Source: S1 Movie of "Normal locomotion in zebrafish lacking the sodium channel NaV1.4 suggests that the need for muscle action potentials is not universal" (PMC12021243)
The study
The authors used CRISPR-Cas9 to make zebrafish lacking both scn4aa and scn4ab, the two genes that together encode the muscle sodium channel NaV1.4, and test what this channel does in muscle excitation and swimming. They compare the behaviour of mutant and wild-type fish.

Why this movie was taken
It is the wild-type reference for the touch test in embryos. A wild-type embryo, 4 days post fertilization, is in normal water (not the viscous methylcellulose used in other tests). Its trunk is mechanically stimulated with a plastic pipette. Single view through a stereomicroscope, greyscale, with no fluorescent marker. The methods give a high-speed camera at 1,000 frames per second; whether the movie file keeps every recorded frame is not stated. No clock or scale bar is visible in the frames supplied. In the study, body turning is measured as the angle of a line from the swim bladder to the midpoint between the eyes.

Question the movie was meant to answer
How does a wild-type embryo move after a touch to the trunk, and how do its body shape, heading and position change over time?

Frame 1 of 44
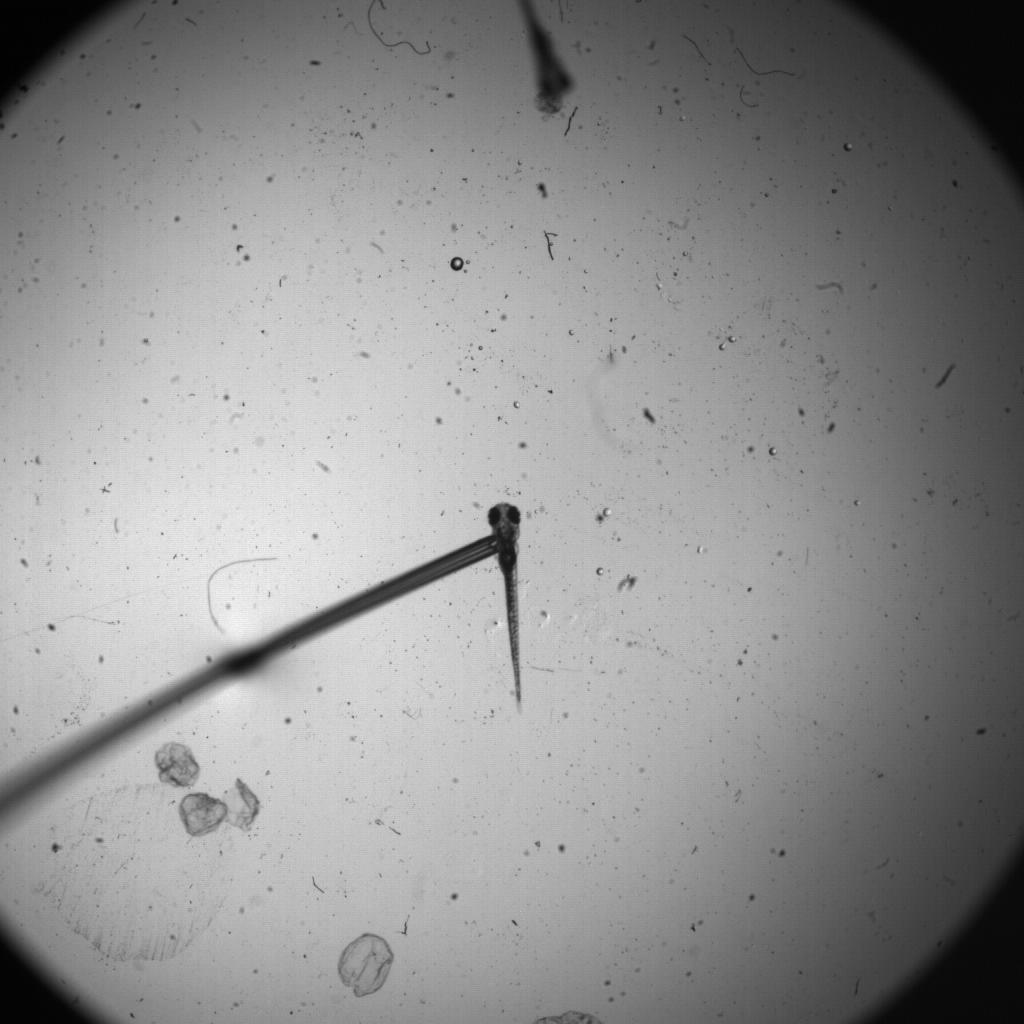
The embryo is at rest, with its trunk muscle not visibly contracting: head, swim bladder region and tail lie almost in one line, with no bend to either side. Both eyes show, so we look along its dorsoventral axis, and side-to-side bending will happen in the plane of view. The pipette tip meets the flank just behind the head, beside the swim bladder, although one projection cannot prove that it is already pressing on the skin.

The faint repeating pattern along the tail fits the segmented myotomes, the blocks of axial muscle that power swimming. From other work, touch on the trunk excites somatosensory neurons (Rohon-Beard and, by this age, dorsal root ganglion cells), and abrupt stimuli can recruit the Mauthner cell and other reticulospinal neurons. These drive motor neurons on one side while commissural inhibition silences the other. Acetylcholine then depolarizes the muscle fibres, and calcium release makes them contract. NaV1.4 is the channel expected to carry a muscle action potential, but zebrafish fast fibres have many endplates along their length, and adults lacking both NaV1.4 genes still escape normally (PMC12604801), so endplate depolarization alone may suffice.

This wild-type embryo has both NaV1.4 genes, so it sets the reference for how quickly and strongly the muscle can bend the body, turn the heading and push the fish away. The straight posture is the baseline.

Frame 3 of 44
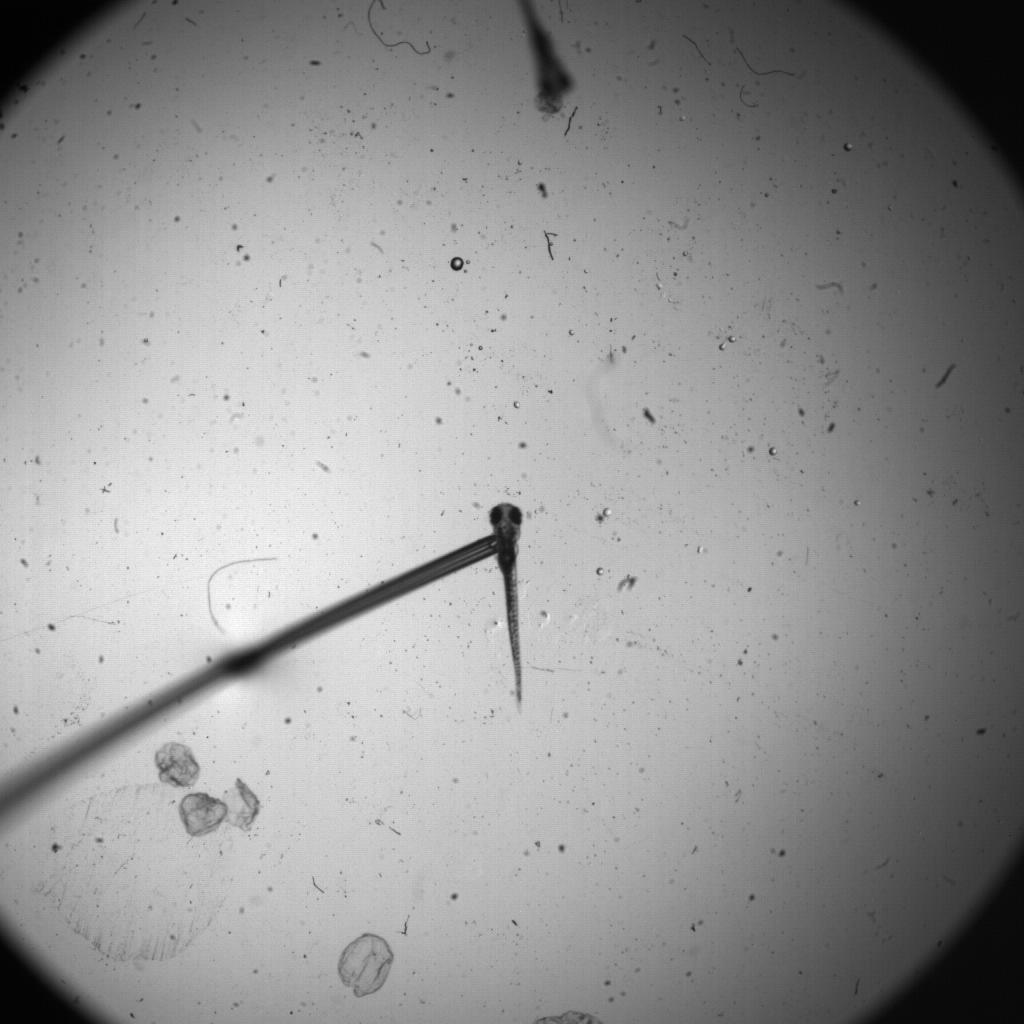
The embryo is probably just starting its response. Its posture holds from frame 1 to frame 2, but by frame 3 the head has tipped a few degrees away from the touched flank. The swim bladder region has hardly moved, and the tail now carries a very shallow curve. The change is close to the limit of what can be measured, so later frames must confirm it.

If it is active, the first myotomes to shorten are those on the side opposite the pipette, which would pull the head away from the touch. This fits the known circuit, in which sensory input from the touched side recruits motor neurons on the other side. A passive nudge from the pipette could also rotate the head, but a push at the flank should carry the trunk along too, and that is not evident. The embryo has not yet travelled, as expected if bending comes before propulsion.

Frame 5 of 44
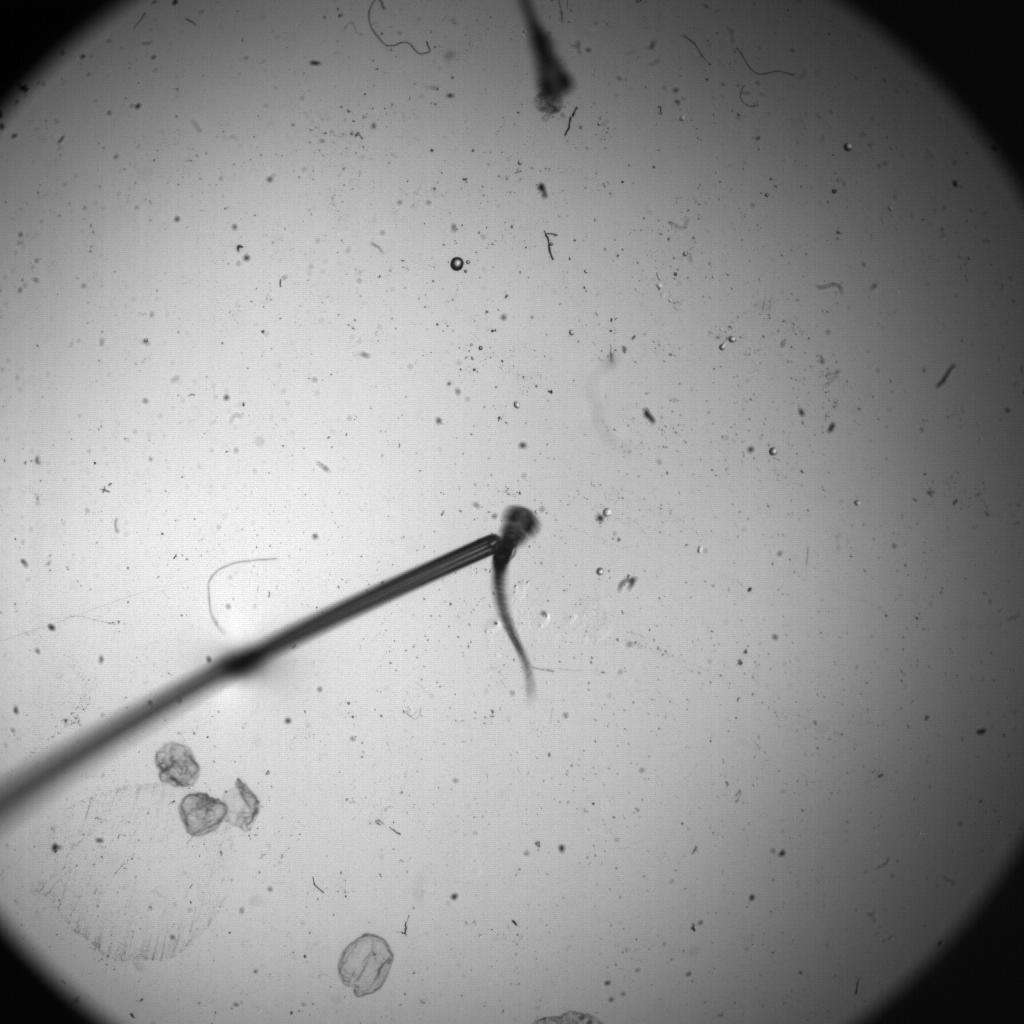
The embryo is now clearly bending itself: axial muscle on the side opposite the pipette is shortening and pulling the body into the start of a C. The head turns away from the touched flank, by about 14° by frame 4 and roughly 30° from its starting line by frame 5, when it is fast enough to blur. The tail swings to the same side while the swim bladder region and anterior trunk shift slightly the other way, toward a pipette that stays still. A push could not produce that recoil, so this settles frame 3's doubt in favour of active contraction.

The tail tip lags, with a slight reverse curve, probably because water drag holds back the thin tail, or because contraction has not yet reached it. Such rapid acceleration suggests many fast fibres recruited nearly together, though the movie shows only the movement and says nothing about how each fibre is excited. The embryo is reorienting without yet travelling.

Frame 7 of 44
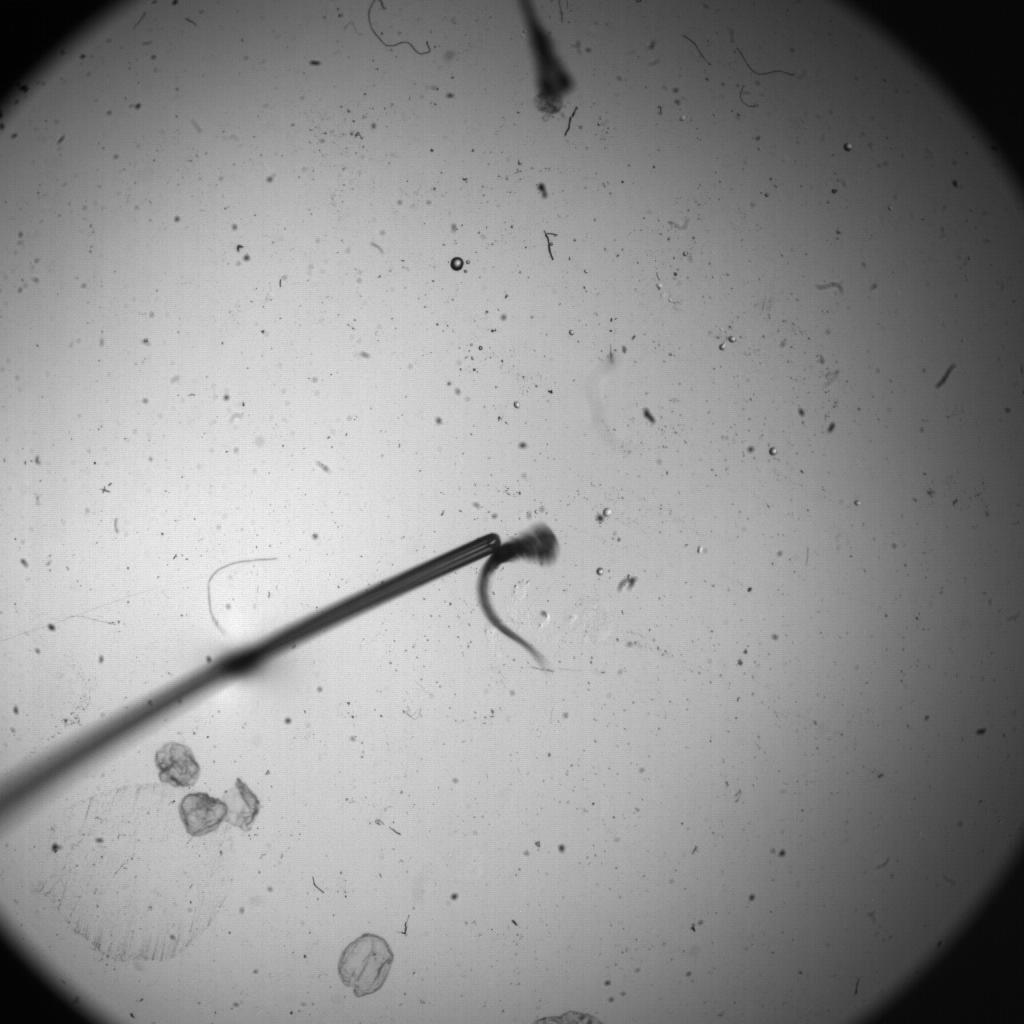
The embryo is deepening its C-bend: the muscle on the side opposite the pipette keeps shortening, with no sign yet of relaxation or of a bend to the other side. The head turns by roughly another 25° in each frame, reaching about 55° and then roughly 80° from its starting direction. If every recorded frame was kept, that is over 20° per millisecond, the kind of speed a Mauthner-type escape should produce, although speed alone does not prove that the Mauthner cell fired.

The bend is strong from just behind the swim bladder into the anterior tail, and this part of the trunk bows further toward the touched side while head and tail swing the other way. These opposing movements let the fish rotate with little net displacement. The tail tip is drawn forward but keeps its slight reverse curve, so it still lags, probably through drag. Underneath, many fast fibres are probably contracting together, synchronized by near-simultaneous motor neuron firing, while commissural inhibition presumably keeps the touched side quiet.

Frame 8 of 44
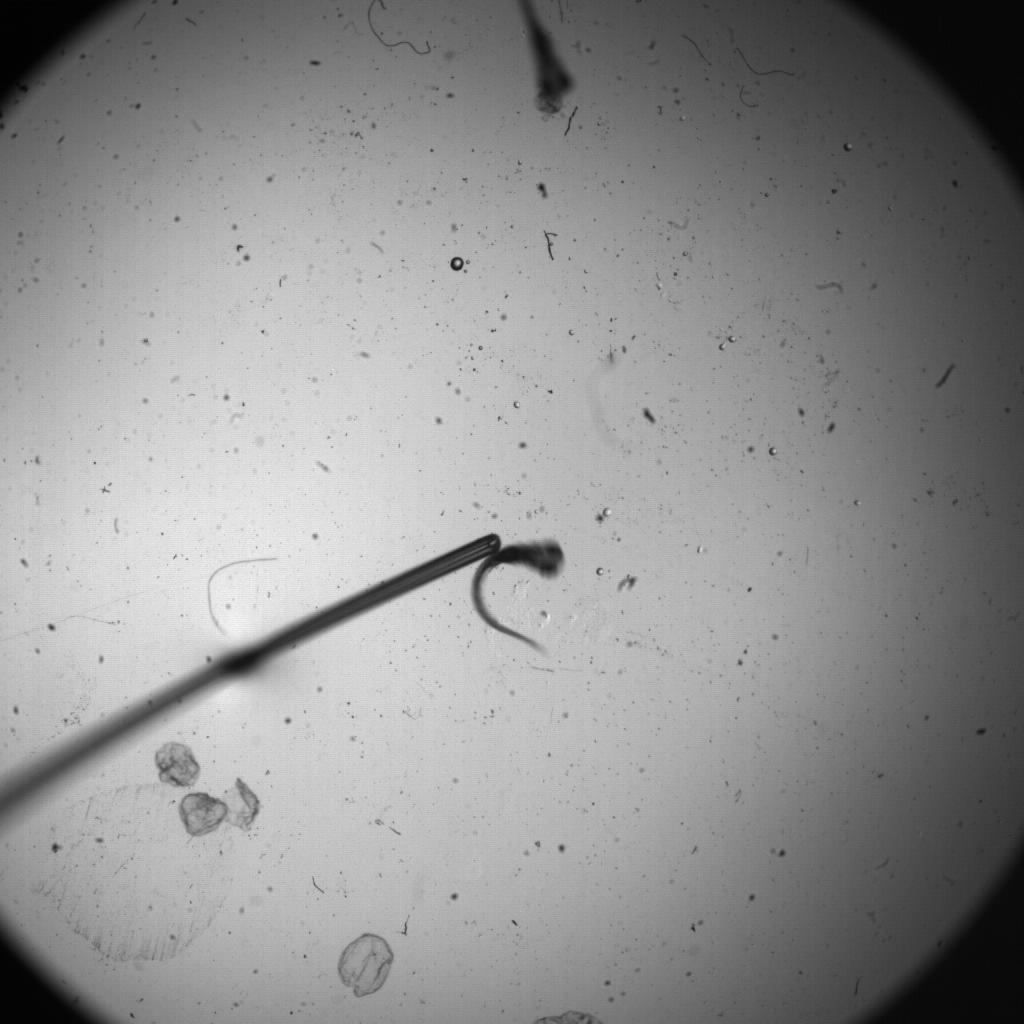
The embryo is still in the first, one-sided contraction, and its C is closing. The head turns by roughly another 20°, a little less than in the frame before, to about 100° from its starting direction, so it has passed perpendicular. The muscle opposite the touched side therefore still outpulls drag and body stiffness, and nothing shows that the touched side has begun its own contraction.

The bend is now also deepening in the tail. The anterior tail bows further toward the touched side, and the distal tail swings forward, narrowing the gap between tail tip and head. A bend that extends tailward fits later shortening in posterior myotomes, slower movement against drag, or both; posture cannot separate them. The end of the tail still trails.

The swim bladder region stays beside the pipette, so the fish is rotating rather than travelling. Contact with the tip could brace the trunk as a pivot, but the stationary pipette cannot supply this bending; sustained fast-fibre force probably does.

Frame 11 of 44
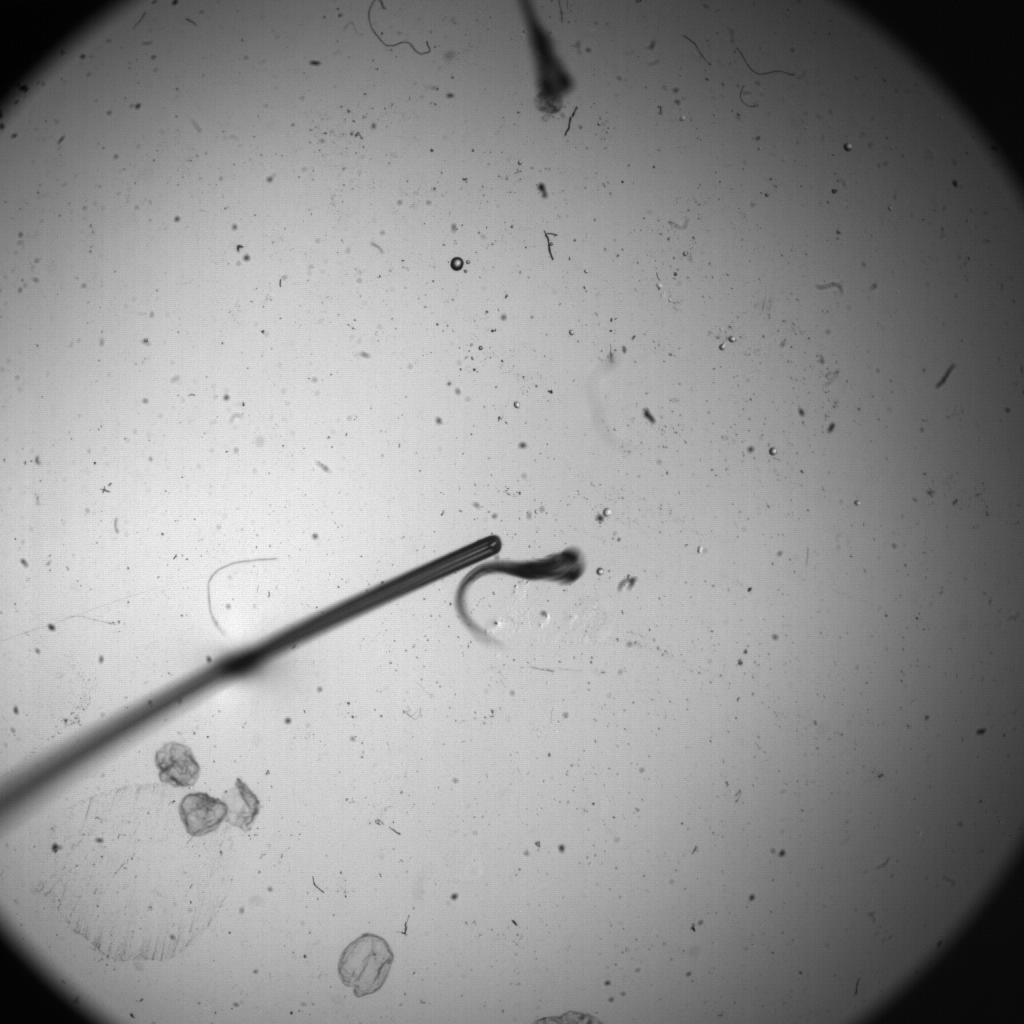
The embryo is switching from turning to propulsion: the first bend is passing into the tail while a counterbend starts up front. Its turn peaks at frame 9, with the head about 110° from its starting direction and sharp again because it has nearly stopped. By frame 11 the head has swung back roughly 20° toward the touched side and blurs once more.

The anterior trunk, no longer the most bent part, now curves slightly toward the touched side while the tail keeps its original C, so the body forms an S. Elastic recoil could straighten the trunk, but bending past straight suggests that anterior myotomes on the touched side are now contracting, probably as commissural inhibition lifts and motor activity alternates.

The tail tip loses its reverse curve and sweeps backward, away from the head, as head and swim bladder advance past the still pipette, the first clear travel. The tail is probably pushing water rearward. Fast fibres must now relax and contract in sequence along both sides, within a few milliseconds if every recorded frame was kept; motor neuron timing probably sets that order.

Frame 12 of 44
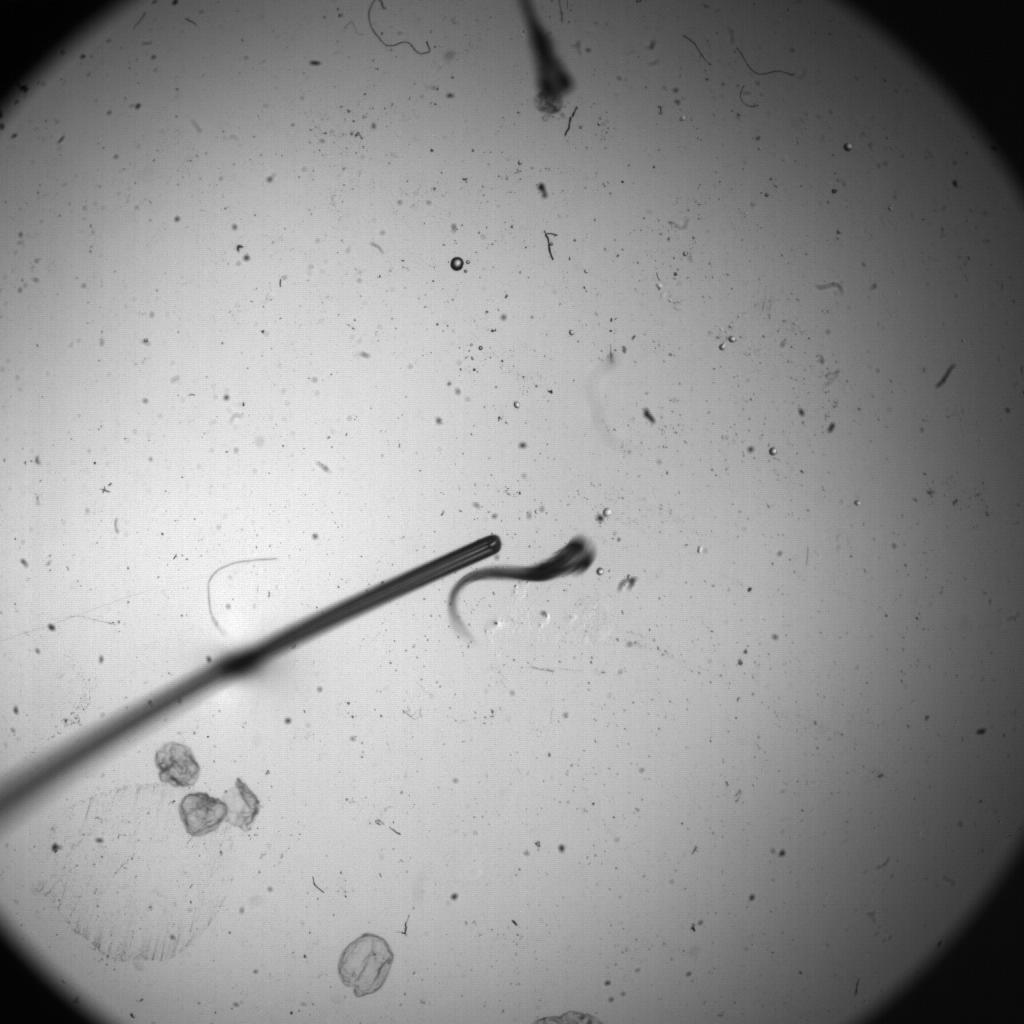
The embryo is strengthening its counterbend, and its body now gathers real forward speed as the propulsive wave moves tailward. The head swings roughly another 15–20° toward the touched side, leaving it near 70° from its starting direction. Because the anterior trunk bends further past straight, elastic recoil alone becomes a weaker explanation, and active shortening of anterior myotomes on the touched side a stronger one. The sweeping tail's reaction on the body may add to the head's swing.

The first bend survives only in the tail, where it is opening as the tip sweeps further backward. Posterior myotomes opposite the touch may still be active, or just relaxing late. Such opposite curvatures imply that the two sides dominate at different body levels, as expected from a head-to-tail motor wave. The swim bladder region advances by about 6% of body length in this one frame and the body as a whole moves about as far, more than twice its step in the frame before. The opening tail, probably driving water rearward, is thus where the first turn pays off as thrust.

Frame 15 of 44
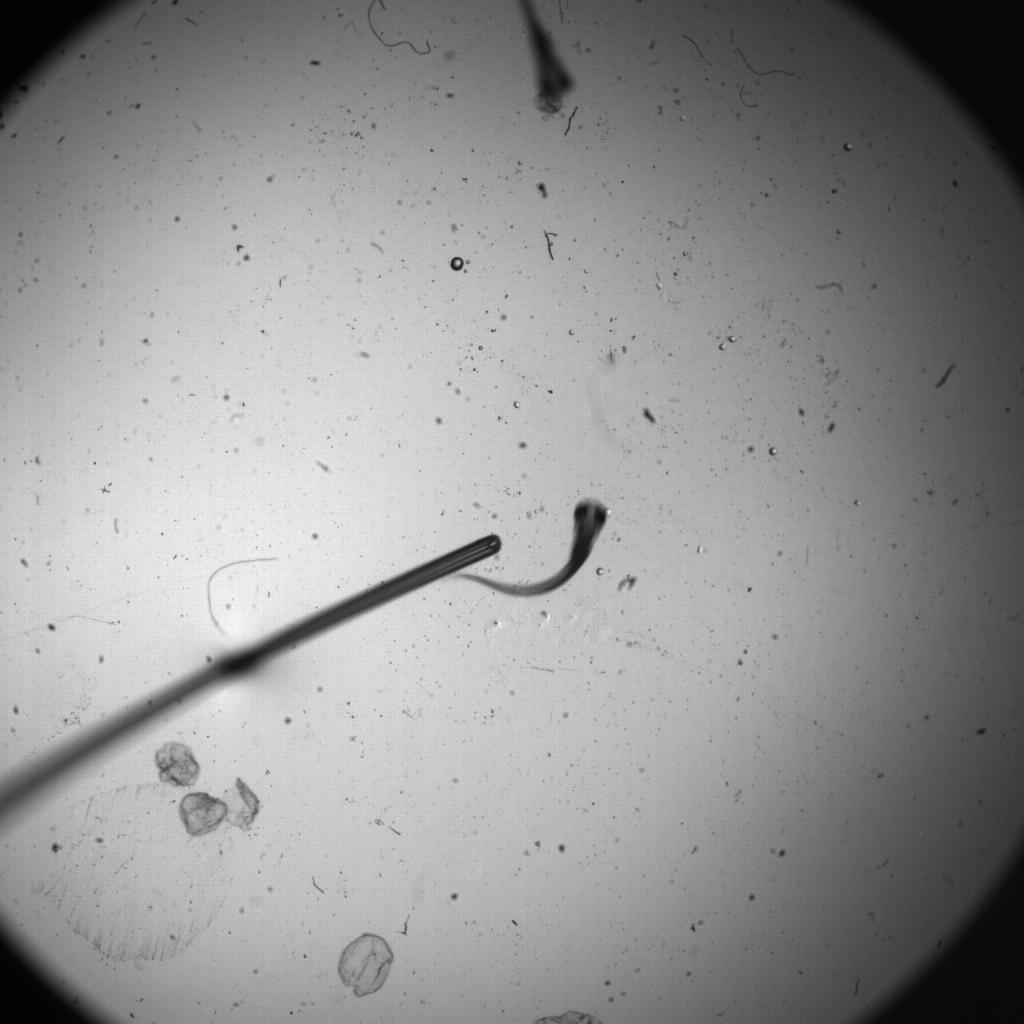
The embryo has almost completed its change of sides: the first bend has nearly run off the tail, and muscle on the touched side now dominates along most of the body. The head swings by about 20° per frame at first and 12° in the last, to about 20° from its starting direction. This largely reverses the initial head turn, but it is part of the stroke, so head angle alone does not yet give the escape course.

The S becomes mainly one C facing the pipette, deepest behind the swim bladder. The old bend shrinks to a hook at the tail tip by frame 14 and to a faint trace by frame 15, supporting a tailward-travelling wave. The tail sweeps toward the touched side while the swim bladder region advances about a fifth of body length, well clear of the pipette tip, so the stroke is now propelling the fish.

Opposite fibres have presumably relaxed while touched-side fast fibres contract, a rapid alternation set by the spinal circuit. The tail tip now lies beside the pipette, which may obstruct it.

